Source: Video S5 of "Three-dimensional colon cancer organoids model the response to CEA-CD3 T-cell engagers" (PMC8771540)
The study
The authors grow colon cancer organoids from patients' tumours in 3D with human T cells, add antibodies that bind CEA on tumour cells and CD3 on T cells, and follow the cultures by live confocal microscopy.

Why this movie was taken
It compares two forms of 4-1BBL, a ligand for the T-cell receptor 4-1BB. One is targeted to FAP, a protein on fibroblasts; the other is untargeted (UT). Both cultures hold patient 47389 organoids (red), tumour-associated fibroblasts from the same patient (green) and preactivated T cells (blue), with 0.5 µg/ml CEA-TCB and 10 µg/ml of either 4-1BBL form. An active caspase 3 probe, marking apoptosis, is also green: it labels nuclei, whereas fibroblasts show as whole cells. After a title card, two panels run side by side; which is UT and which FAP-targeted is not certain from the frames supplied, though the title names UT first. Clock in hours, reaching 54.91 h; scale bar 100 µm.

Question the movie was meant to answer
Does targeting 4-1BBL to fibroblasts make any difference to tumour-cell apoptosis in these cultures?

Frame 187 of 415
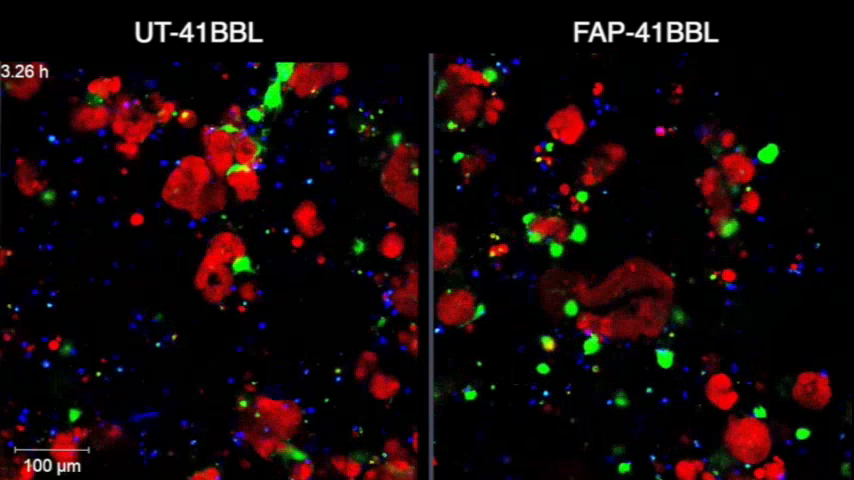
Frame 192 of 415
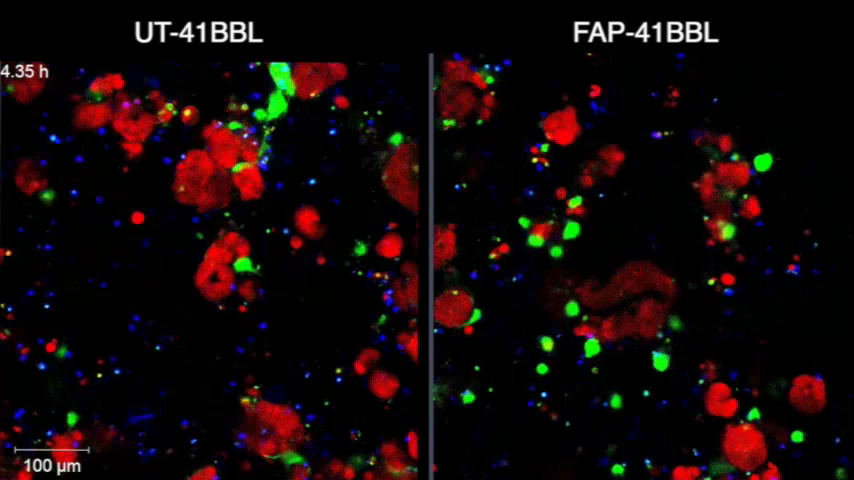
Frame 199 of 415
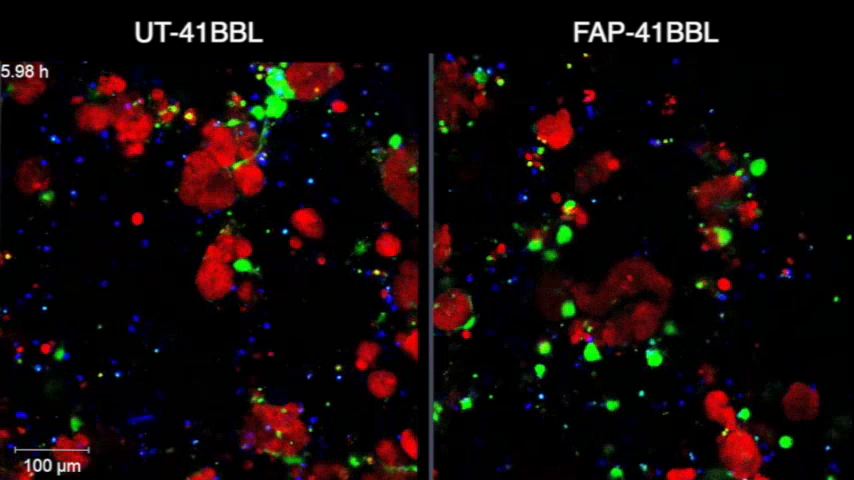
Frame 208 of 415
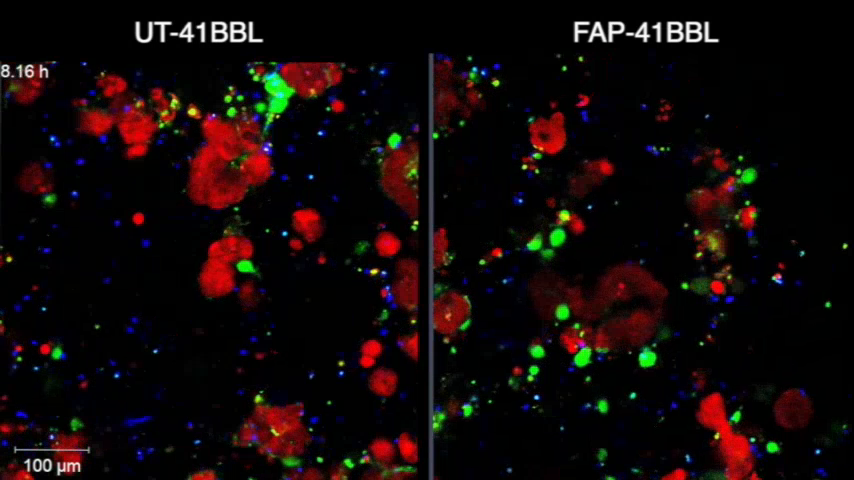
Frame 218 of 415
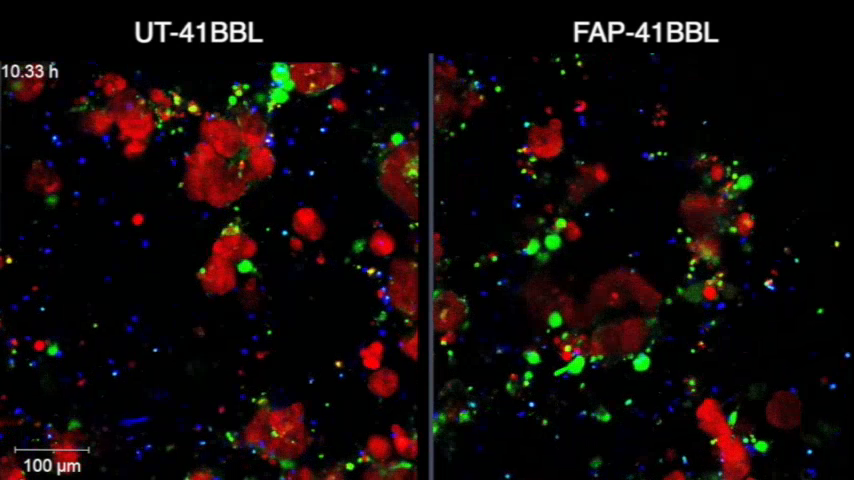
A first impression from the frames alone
FAP culture differs in tumour-overlapping caspase signal, not in the number of free caspase-range bodies. Earlier measurements of this movie put overlap at about 2% of tumour area in both cultures at first, then 5-6% in UT and about 18% near 36 h with FAP-4-1BBL. Free compact bodies rose alike, from about 25 to 160 per field. If real, fibroblast-anchored costimulation redirects or focuses killing onto tumour tissue without raising total death. Alternatively, T-cell and fibroblast death may swamp the free-body count, or fibroblasts lying over tumour may inflate the overlap. The single field per condition and the FAP gel's drift limit confidence.

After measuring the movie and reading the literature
More tumour death with fibroblast-anchored costimulation, as published
In one filmed field per treatment, the culture given the fibroblast-anchored T-cell booster shows more death signal on tumour tissue, as the authors report, while free green bodies across the field rise about equally; but one gel shrinks by a third and fibroblasts share the same green colour, so the movie cannot show that killing was redirected onto tumour.

What cannot be tested comes first. Deciding whether fibroblast-anchored 4-1BBL redirects killing needs separate colours for dying cells and fibroblasts, several fields in 3D, and a culture without CEA-TCB. This movie has one field per arm, and no other opened movie contains 4-1BBL (0 of 3).

The observation is largely there. Green signal over tumour starts at about 6% in both cultures and by 36 h reaches 12% in UT and 30% in FAP. FAP is higher at 4 of 4 red thresholds, but the ratio runs from 2.2 to 3.4 because the red dye fades and the mask shrinks; absolute overlapping area differs 1.65-fold. Free bodies rise alike across the field: off-tumour bodies gain 69 in UT and 65 in FAP by 36 h, 73 and 84 by 55 h, although FAP starts and ends higher.

Much of the overlap gap is not clean evidence of tumour-cell death. Small green objects overlap tumour equally; the excess lies in large connected masses. Nearly half of FAP overlap is broad solid green, like fibroblasts or organoid rims, and removing it leaves 16% against 11%. A stricter removal of green-dominant zones reverses the late difference. Raw counts of bodies on tumour are no higher in FAP (144 against 146 at 36 h).

The FAP gel also contracts to about 64% of its area while UT stays still, drawing organoids, fibroblasts and debris together. I therefore followed the same gel and divided by its starting tumour area. On-tumour bodies were higher in FAP in 7 of 7 overlapping windows at both times, but FAP began higher in 6 of 7. In four separate quadrants the rise was greater in FAP in 3 of 4 at each time. Off-tumour bodies also rose more in 4 of 4 quadrants at 36 h, but in only 1 of 4 at 55 h. So whole-field counts suit redirection, while tissue-based counts at 36 h suit more death of both kinds. The movie cannot settle it.

The authors report and plot the tumour part: Fig 6E shows more caspase-positive tumour events with FAP-4-1BBL. Fig S6, with near-infrared fibroblasts, still shows more caspase signal, which argues against fibroblast overlay as the whole cause. Their Methods discard green outside tumour cells, so free bodies go unreported. A later modelling paper gives up to 4.4-fold more killing for this drug pair.

What remains is one contracting gel, which the paper does not mention. Fibroblasts contract collagen ordinarily, and a loosened gel would look the same.

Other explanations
1) Redirection, killing focused on tumour with total death unchanged. For: whole-field totals 223 vs 247 and off-tumour rises +69 vs +65 are alike. Against: in gel-following windows at 36 h off-tumour bodies also rise more in FAP (7 of 7 windows, 4 of 4 quadrants), so total rises too; at 55 h quadrants are mixed, 1 of 4. About 10%.
2) Excess wholly fibroblast cytoplasm over tumour plus contraction. For: 45% of FAP overlap is broad solid green; small-object overlap is equal; field shrinks by a third. Against: Fig S6, where fibroblasts are not green, and the quadrant rises. About 15% as whole cause of this movie's gap, near certain as a contributor.
3) Well or field difference unrelated to the drug. For: one field each, different starting counts. Against: paper states three and two similar experiments. About 15% for this movie.
The rivals overlap, so figures do not sum to one.

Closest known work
Nearest: PMC8771540 (opened; the source): same tumour-caspase difference, plotted with replicates. Left over: free-body counts and contraction of one gel, each from one field per arm.
PMC11497128 (opened): FAP-4-1BBL plus cibisatamab gives up to a 4.4-fold increase in tumour killing in vitro with fibroblasts present; same drug pair and direction; passages read give no location of death.
PMC12641798 (opened by keyword): CEA-4-1BBL with CEA-TCB, describes FAP-4-1BBL as stroma-targeted costimulation in trans; no spatial caspase data in passages read.
PMC6702460 (opened by keyword): fibroblasts contract collagen gels; same kind of behaviour as the FAP field, without tumour or T cells.

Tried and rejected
My first draft said equality of free bodies fails; rechecking rises from baseline shows they are alike per field in 4 of 4 detector settings, so that claim is withdrawn. A spot count that masked large green blobs gave fewer on-tumour bodies in FAP; set aside because it also removed dense clumps of resolved round bodies, but reported. The green-dominant exclusion, which reverses late, may remove dying organoids along with fibroblasts, so it is ambiguous. The first flow script failed, rerun in a check. Overlapping windows are not independent, hence the quadrants. Peaks in clumps are under-split; depth movement is uncorrected.

